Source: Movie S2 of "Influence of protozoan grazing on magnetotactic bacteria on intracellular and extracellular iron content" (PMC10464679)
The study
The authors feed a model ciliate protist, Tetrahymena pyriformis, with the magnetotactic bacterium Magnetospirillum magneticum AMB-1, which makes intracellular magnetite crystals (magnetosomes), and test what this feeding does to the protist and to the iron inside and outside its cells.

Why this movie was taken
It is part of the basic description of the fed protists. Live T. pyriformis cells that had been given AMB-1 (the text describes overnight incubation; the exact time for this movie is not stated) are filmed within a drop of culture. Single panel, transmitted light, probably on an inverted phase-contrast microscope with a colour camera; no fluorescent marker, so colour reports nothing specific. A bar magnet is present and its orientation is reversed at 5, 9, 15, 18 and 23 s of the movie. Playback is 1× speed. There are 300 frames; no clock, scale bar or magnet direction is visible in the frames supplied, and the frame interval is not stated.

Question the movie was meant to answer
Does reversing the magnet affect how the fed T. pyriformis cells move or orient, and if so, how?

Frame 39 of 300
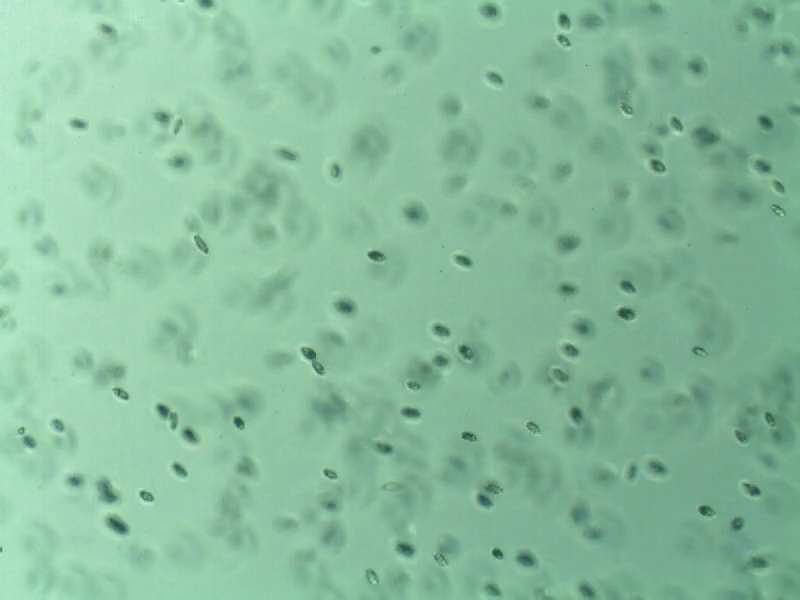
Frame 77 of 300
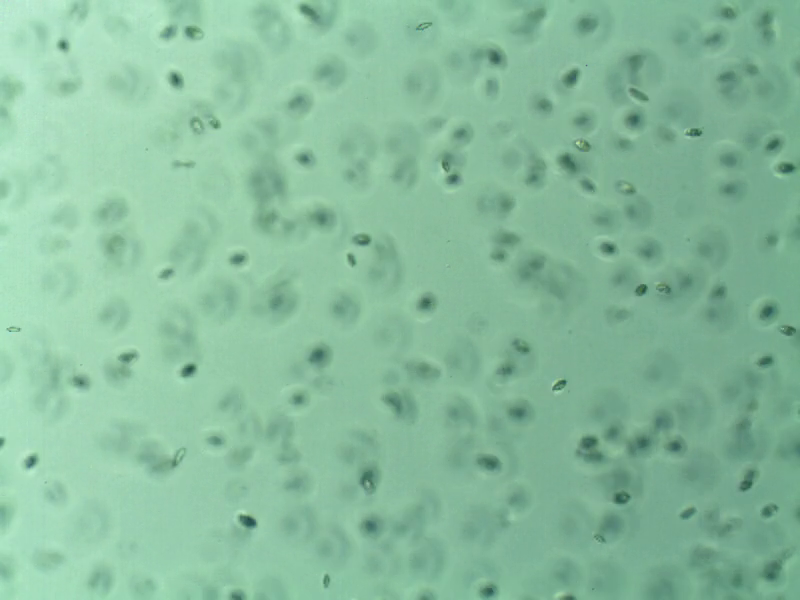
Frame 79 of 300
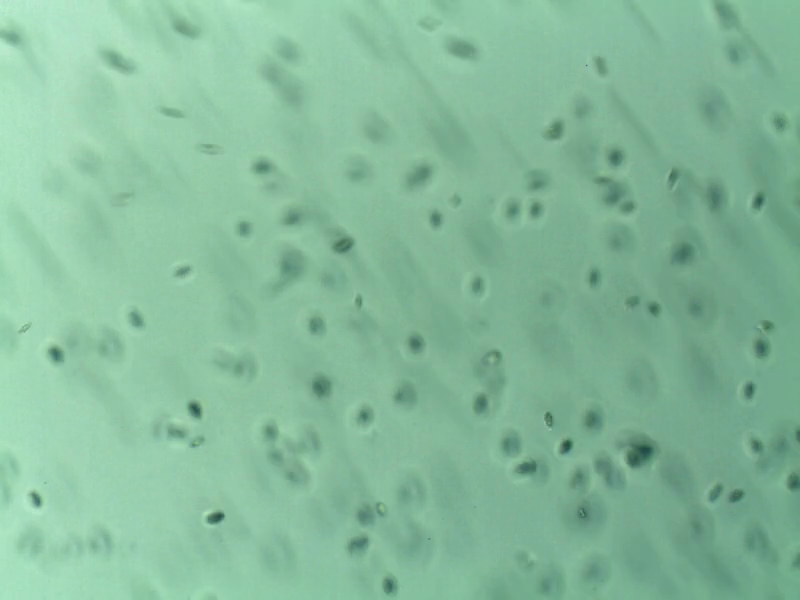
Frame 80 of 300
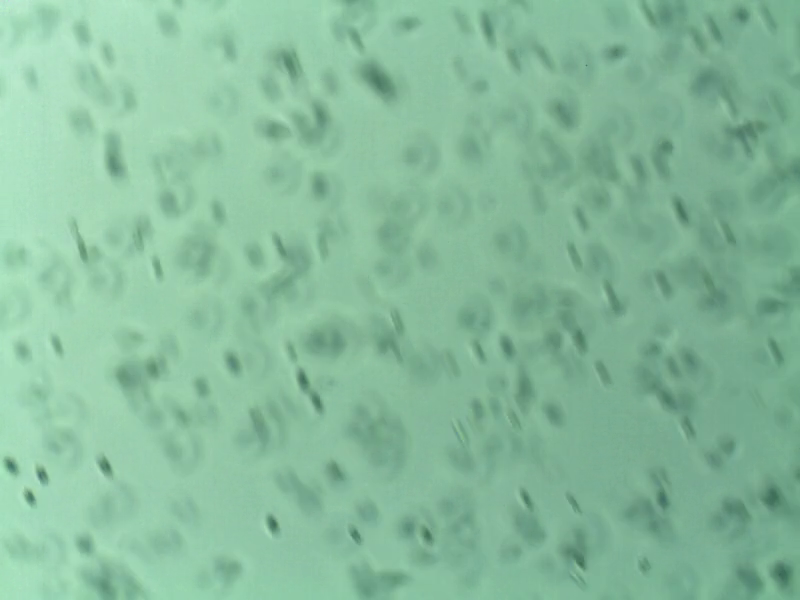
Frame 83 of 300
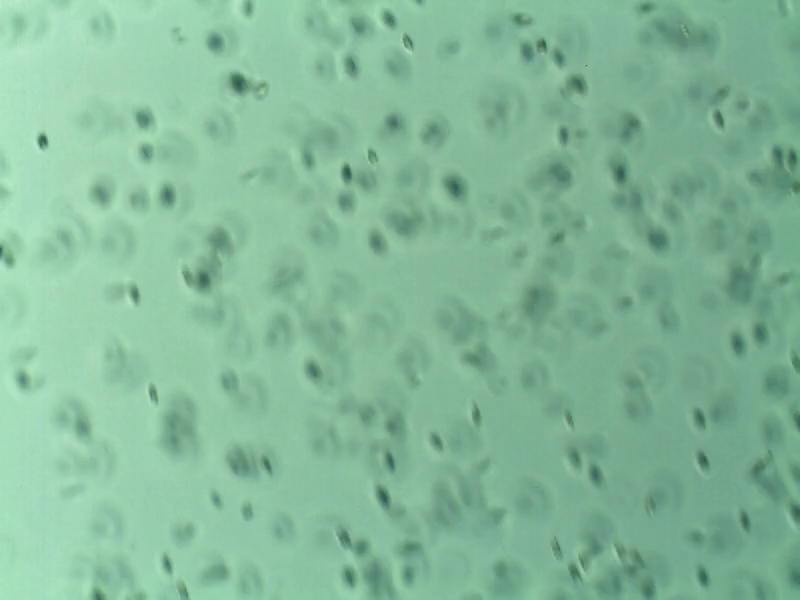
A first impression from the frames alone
Fed Tetrahymena make five collective forward-swimming U-turns that behave as if hosts inherited a permanent magnetic moment. Seen: around frames 42, 78, 134, 162 and 208 bodies and paths swing together through about 180 degrees and the majority heading reverses, with cells advancing along arcs instead of backing up; the end of the second turn is hidden by a displacement of the view. Inference: the spacing matches 5, 9, 15, 18 and 23 s at about 9.2 frames per second. Established: an induced moment or jumbled crystals would set at most an axis, not a polar heading that follows each reversal. The surprise is that prey taken apart in vacuoles can still summate to a net moment that is mechanically coupled to the cell body firmly enough to out-steer ciliary swimming. A weak moment rotating freely inside its vacuole would not do this. Magnetite as the source is not shown here, and no unfed control is visible.

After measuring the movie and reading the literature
Ciliates fed magnetic bacteria turn with a magnet
Ciliates that ate magnetic bacteria swing round as a group and mostly swim the opposite way after each of five magnet reversals, as the authors already report; whether each cell carries a fixed north-south moment is likely but not proved by this movie.

What is missing comes first. No unfed cells were filmed, the field direction was not recorded, and my test of whether cells carry a fixed north-south moment or only a magnetic axis did not decide: of 45 late-turning measurements in turns 1, 3 and 4, 18 went the way a polar moment predicts and 13 the other way, with median zero.

What is seen is strong for the population. Ciliates swim along one axis in both directions. That axis swings through about 180 degrees five times out of five, centred on frames 42, 77, 134, 161 and 207, matching 5, 9, 15, 18 and 23 s at a fitted 9.19 frames per second to within 1.3 frames. The majority heading alternates in all six intervals, and cells travel with body and path mostly aligned.

For individual cells the evidence is thinner. In turn 1, 12 of 21 moving tracks made a near-full turn, all anticlockwise, and 8 barely turned. Turn 2 gave 2 of 3, turn 3 gave 3 of 7, turn 4 gave 0 of 8, and turn 5 could not be tracked. Crowding and view shifts explain some failures, but non-responding cells cannot be excluded.

Magnetic torque on eaten magnetite is the best cause, supported by the paper's vacuole images, magnetically recovered crystals and declining magnetic fraction, not by these pixels. View shifts accompany turns 2 and 5 and slightly 3 and 4; none was found by tracking in turn 1.

The permanent moment is inference. All five sweeps turn the same way and order persists to mid-turn. If the magnet was swung by hand in the plane, as the paper's method allows, cells with only an easy axis could be carried round. The first reader's exclusion of an axial moment therefore holds only for an abrupt reversal, and 'firm enough to out-steer swimming' is untested.

The source paper states the finding: 180-degree rotation, same pole, polarity from engulfed magnetosomes, and cites Uronema marinum as similar. One difference remains. It reports no apparent difference between north- and south-seekers; here one polarity led in 18 of 18 snapshots, about 70% of counts, though weakly in the last interval. Local sorting in the drop is the simplest cause. Coils giving an abrupt reversal, unfed cells and a whole-drop view would test both points.

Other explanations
1. Axial (easy-axis) moment carried round by a field swept in-plane by hand. For: 5 of 5 sweeps have the same sense, order stays about 0.4-0.55 to mid-turn in turns 1-5, and the paper says the magnet was turned by hand. A persistent majority does not exclude it, since axial cells locked to a slow sweep would also reverse together. Against: the authors' statement only; my test does not decide. 0.25 for most responding cells.
2. Handling artefact (bump, light, shadow). For: view shifts accompany turns 2 and 5, and slightly 3 and 4. Against: turn 1 has no shift in the track-based estimate, the shift at frame 225 and focus changes at 242-250 bring no axis sweep, and mean brightness changes little. Without an unfed control: 0.04.
3. Bulk flow or drift. Against: bodies rotate and opposite headings coexist. 0.01.
4. The common anticlockwise sense reflects cell handedness, not magnet handling: not separable here.
5. For the polarity excess, mislinked tracks or local sorting in the drop. Mislinks alone would not alternate in 6 of 6 intervals; local sorting is untested and is my preferred cause.

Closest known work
PMC10464679 (source, opened): same organism, same movie, same 180-degree response and fixed polarity. What is left: turn timing and common turning sense measured here, and a local polarity excess in place of 'no apparent difference'.
Not opened, known through the source's text only: Monteil et al. 2018, Uronema marinum, magnetosome chains in vacuoles and a magnetic response called similar; Martins et al. 2007, ciliates eating a multicellular magnetotactic bacterium; Bazylinski et al. 2000, dinoflagellates no longer responsive after ejecting magnetic vacuoles; Chen et al. 2021, Uronemella.
PMC8288953 (passages opened) and PMC9160268 (passages opened): reviews; no reversal test of grazers in the passages read.
Eight searches found no closer open paper.

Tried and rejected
First tracker without view-shift correction: too few tracks across turns, redone. Phase correlation for view shifts: unreliable. Strict full-coverage tracking: turn 1 kept 8 of 21 non-turners, turn 4 gave 0 of 8 full reversals, turn 5 no tracks. Late-turn polar/axial test: all turns pooled, 120-150 deg leaned anticlockwise (48% v 19%, n=21) but 90-120 deg was 40% v 33% (n=30), median about 0; turns 1, 3, 4 alone: 18 v 13 of 45. Polarity by track-length cut-off and by snapshot. No near-identical consecutive frames. Frames after 250 are in another focal plane.

